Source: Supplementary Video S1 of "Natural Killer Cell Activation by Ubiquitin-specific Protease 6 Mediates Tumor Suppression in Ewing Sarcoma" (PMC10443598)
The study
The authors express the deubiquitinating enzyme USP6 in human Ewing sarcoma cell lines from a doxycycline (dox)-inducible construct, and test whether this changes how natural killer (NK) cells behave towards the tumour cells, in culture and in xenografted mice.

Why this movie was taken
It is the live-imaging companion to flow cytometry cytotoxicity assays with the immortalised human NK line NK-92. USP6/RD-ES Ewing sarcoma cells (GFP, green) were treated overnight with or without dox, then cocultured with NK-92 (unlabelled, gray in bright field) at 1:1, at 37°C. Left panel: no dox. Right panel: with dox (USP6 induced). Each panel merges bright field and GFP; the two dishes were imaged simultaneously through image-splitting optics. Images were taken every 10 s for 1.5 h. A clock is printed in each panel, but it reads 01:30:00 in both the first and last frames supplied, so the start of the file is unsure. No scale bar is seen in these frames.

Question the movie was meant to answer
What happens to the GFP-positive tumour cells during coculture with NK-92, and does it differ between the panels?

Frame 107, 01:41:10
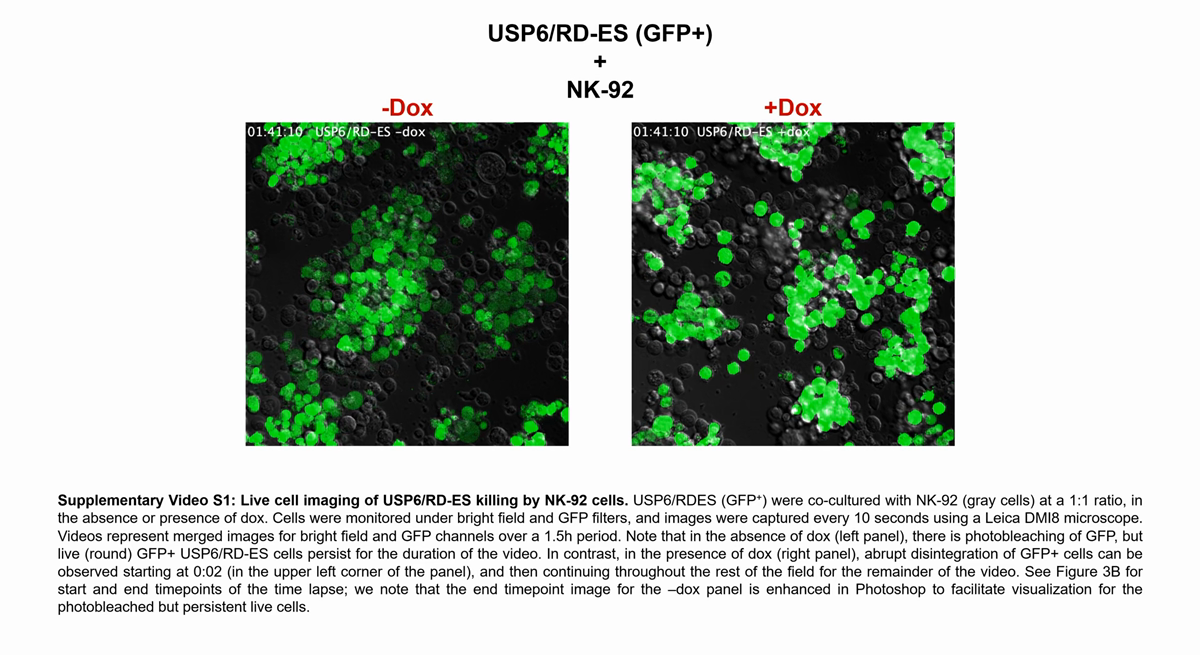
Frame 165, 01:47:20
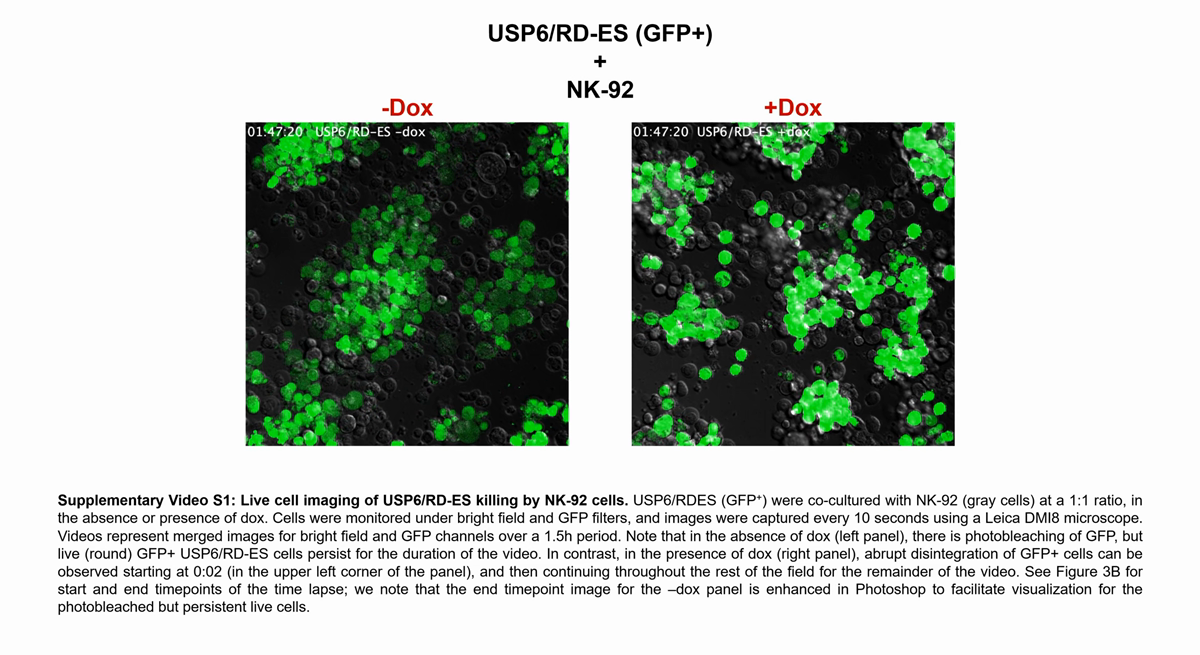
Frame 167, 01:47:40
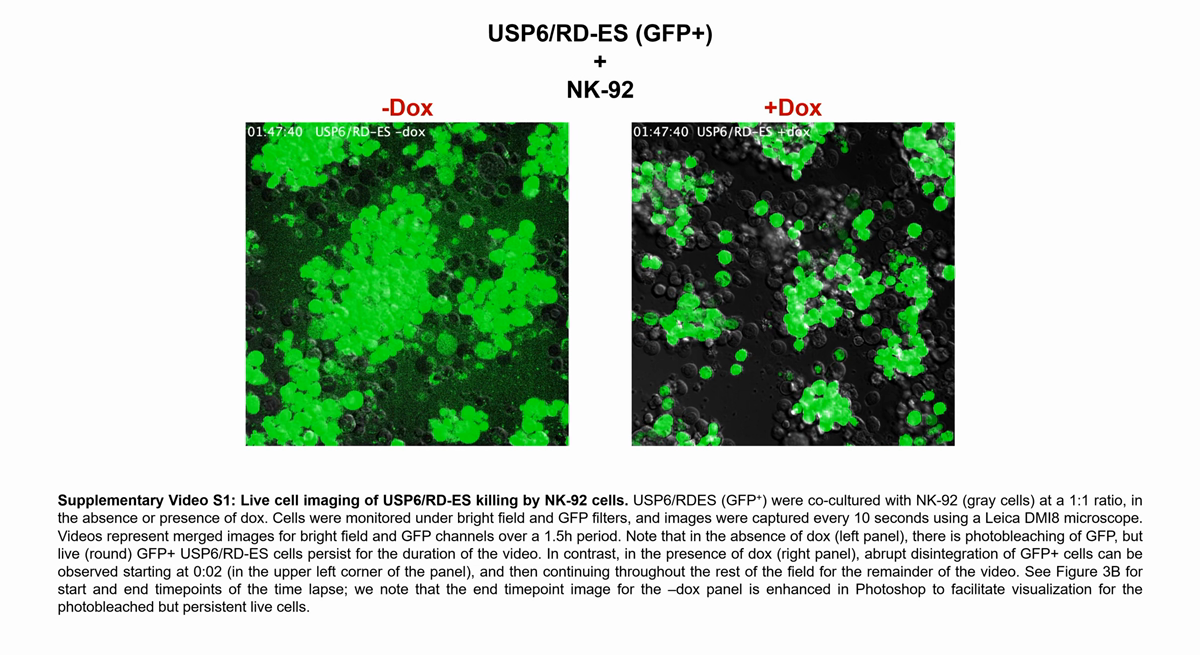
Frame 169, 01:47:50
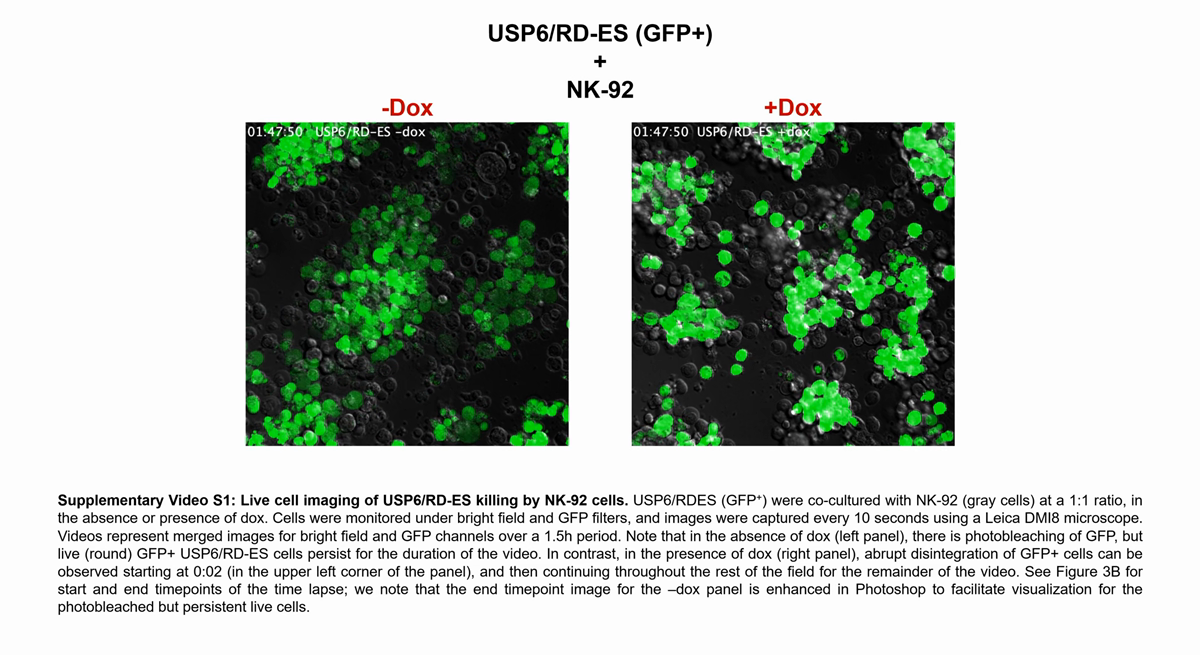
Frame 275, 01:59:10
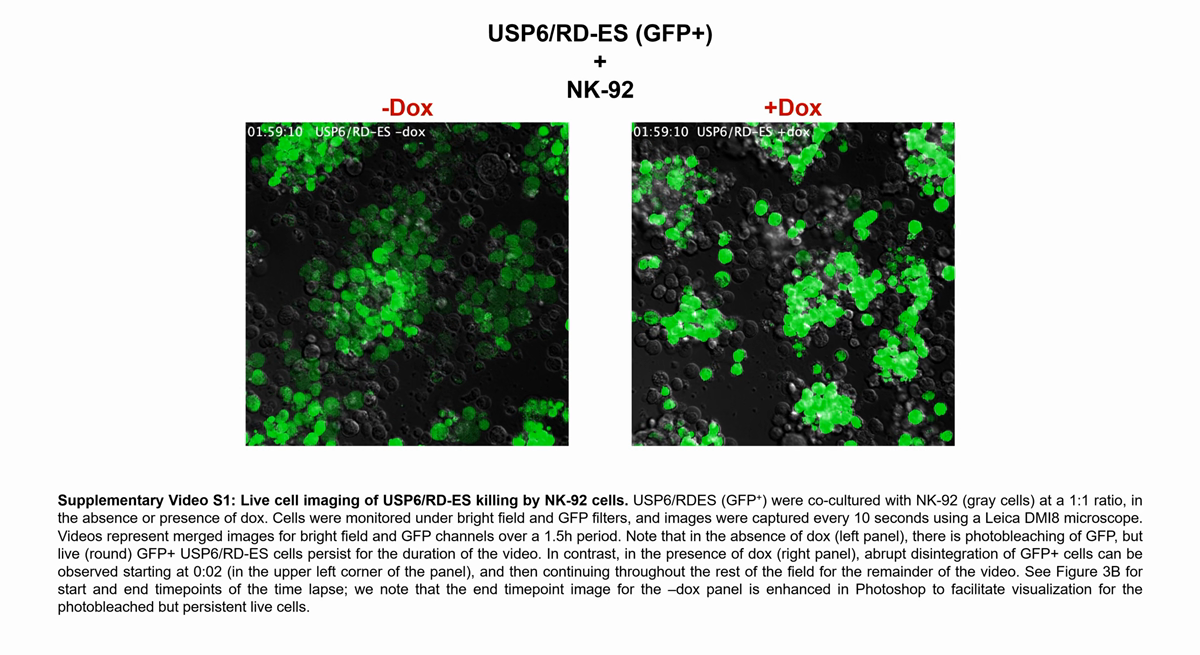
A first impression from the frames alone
USP6-expressing clusters die as units, in an order that does not follow distance. Frames show clusters collapsing at different times: upper-left mostly by about 02:16, top and right-of-centre by about 02:31, then bottom and left-hand by about 02:47, and the last upper-right core by 02:50. Most cells within a cluster go within roughly 10-25 minutes. The left-hand cluster lies just below the upper-left one, yet holds far longer than more distant clusters. A soluble death factor spreading evenly through the dish should not spare such a close neighbour. Inference: death may be correlated inside a cluster through very local TRAIL, FasL or TNF, released contents, contact-coupled stress or a resident group of NK-92 cells. Independent random killing would give less correlation within clusters.

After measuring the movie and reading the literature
Tumour cell clumps die at different times
In one dish, tumour cells sharing a clump lost their glow at more similar times than chance would give, but each clump died over tens of minutes rather than as a unit, and the movie cannot tell a signal inside the clump from killer cells simply arriving there first.

The tests that would decide this cannot be run here: NK-92 are unlabelled, no death-ligand was blocked, and there is one field without a replicate. The movie can show whether loss of GFP is correlated within clusters, not why.

The clusters do differ. Upper-left lost half its bright GFP area at clock 125 min, top at 133 and right at 138; the other five fell between 149 and 156 min. The left cluster does outlast its upper-left neighbour by 29 min, though it falls along with four others. Bright-field brightness is stable and some cells stay bright to the end, so bleaching or focus is unlikely to explain this.

'Die as units' is too strong. Seven of eight clusters completed the 80% to 20% fall, in 20 to 50 min, and lower-right never did. Yet timing is correlated. In 58 tracked units from eight clusters, ICC was 0.48 (p<0.001), and it survived leaving out any one cluster. A tile analysis that needs no tracking gave 0.41 to 0.48.

How much of this belongs to clusters rather than to place or early attack is unsettled. Without the two earliest clusters ICC is 0.13 (p=0.08), but I picked those after seeing the result, and simulated real cluster effects do the same in 12 to 24% of runs. At matched distance, pairs in different clusters differ by 4.9 min more than pairs in one cluster at 25-60 px, with an interval that just includes zero (-0.1 to 11.4). Order did not significantly follow distance (p=0.13-0.19), with only eight clusters. Neighbour-to-neighbour spread was not detected.

The likeliest cause is local NK attack with unequal starts. Upper-left is already partly GFP-negative in frame 1, and clustered units with more gray material nearby went earlier (rho -0.35). Against it, no starting measure predicted timing across the eight clusters, and the gray-neighbour relation was absent in 36 isolated units. Isolated cells surviving beside a dead cluster argue against an evenly spread killer, but do not identify a local one. DR5 induction and the IFN-gamma/CXCL loop make TRAIL or recruitment plausible; neither is tested here.

The legend already states that disintegration begins upper-left and moves through the field. Neither Fig. 3B nor the other figures I opened show cluster timing. Spheroid-to-spheroid variation in killing time governed by effector number is known for T cells. What remains new is a one-field correlation in an NK-92 coculture, and a local death signal at about 15%.

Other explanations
1. Cluster-confined signal (local TRAIL/FasL/TNF, released contents, contact-coupled stress), about 15%. For: ICC 0.48; USP6 raises DR5 in RD-ES (Fig. 4B); stricter tile criterion gives 14.0-14.8 min within vs 17.3-19.6 between. Against: no significant neighbour-to-neighbour correlation inside clusters (45 pairs, p=0.12, a check, low power); distance-matched intervals include zero. Not excluded: simulated genuine cluster effects still give ICC <=0.13 after dropping the two earliest clusters in 24% of runs, 12% of runs matching the observed full ICC.
2. Self-reinforcing NK recruitment per cluster, about 15%. The paper's IFN-gamma/CXCL9/10 loop (Fig. 5) makes it plausible; NK cells cannot be counted here.
3. Regional position (settling, dish gradient), about 10%. A quadratic surface fits 49% of the variance and leaves ICC 0.00, but cluster means shuffled across positions reach that R2 5.5% of the time and that residual ICC or lower 29% of the time, so it does not separate position from cluster.
4. Display, focus or bleaching artefact, about 5%: see a check.
5. Evenly spread soluble killer: disfavoured by survivors beside dead clusters, unless cells differ in sensitivity.

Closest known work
PMC9166723 (opened in passages), nearest: T cells on B16 spheroids; killing time varies widely between spheroids and depends on T-cell number on the spheroid, with recruitment feedback and cooperative killing. Same: clusters in one assay die at different times. Differs: CTLs, counted effectors, hours, many spheroids. Left as new: within-cluster correlated GFP-loss timing for NK-92 on USP6/RD-ES, in one field.
PMC8410835 (opened in passages): additive CTL hits; high local density favours killing, and single CTLs serially kill neighbours.
PMC12520373 and PMC4422268: abstracts only; NK killing of spheroids.
PMC10443598: source, passages and figures above.

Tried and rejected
- My first submission treated the loss of correlation after removing the earliest clusters as refuting it. Withdrawn: the removal was post hoc and genuine cluster effects can give the same result.
- My use of the position surface as evidence against a cluster effect: withdrawn, it cannot separate the two.
- Fixed-disk and first tracking: failed to follow drift (median displacement 0); the neighbour correlation p<0.001 from a check is not used.
- A check tracking still loses some visible survivors; the tile analysis does not depend on it.
- Isolated survival statistic: unreliable counts.
- -dox panel as timing control: bleaching.
- Not runnable here: labelled NK counts, TRAIL/FasL/TNF block, caspase or membrane dye, replicate fields.

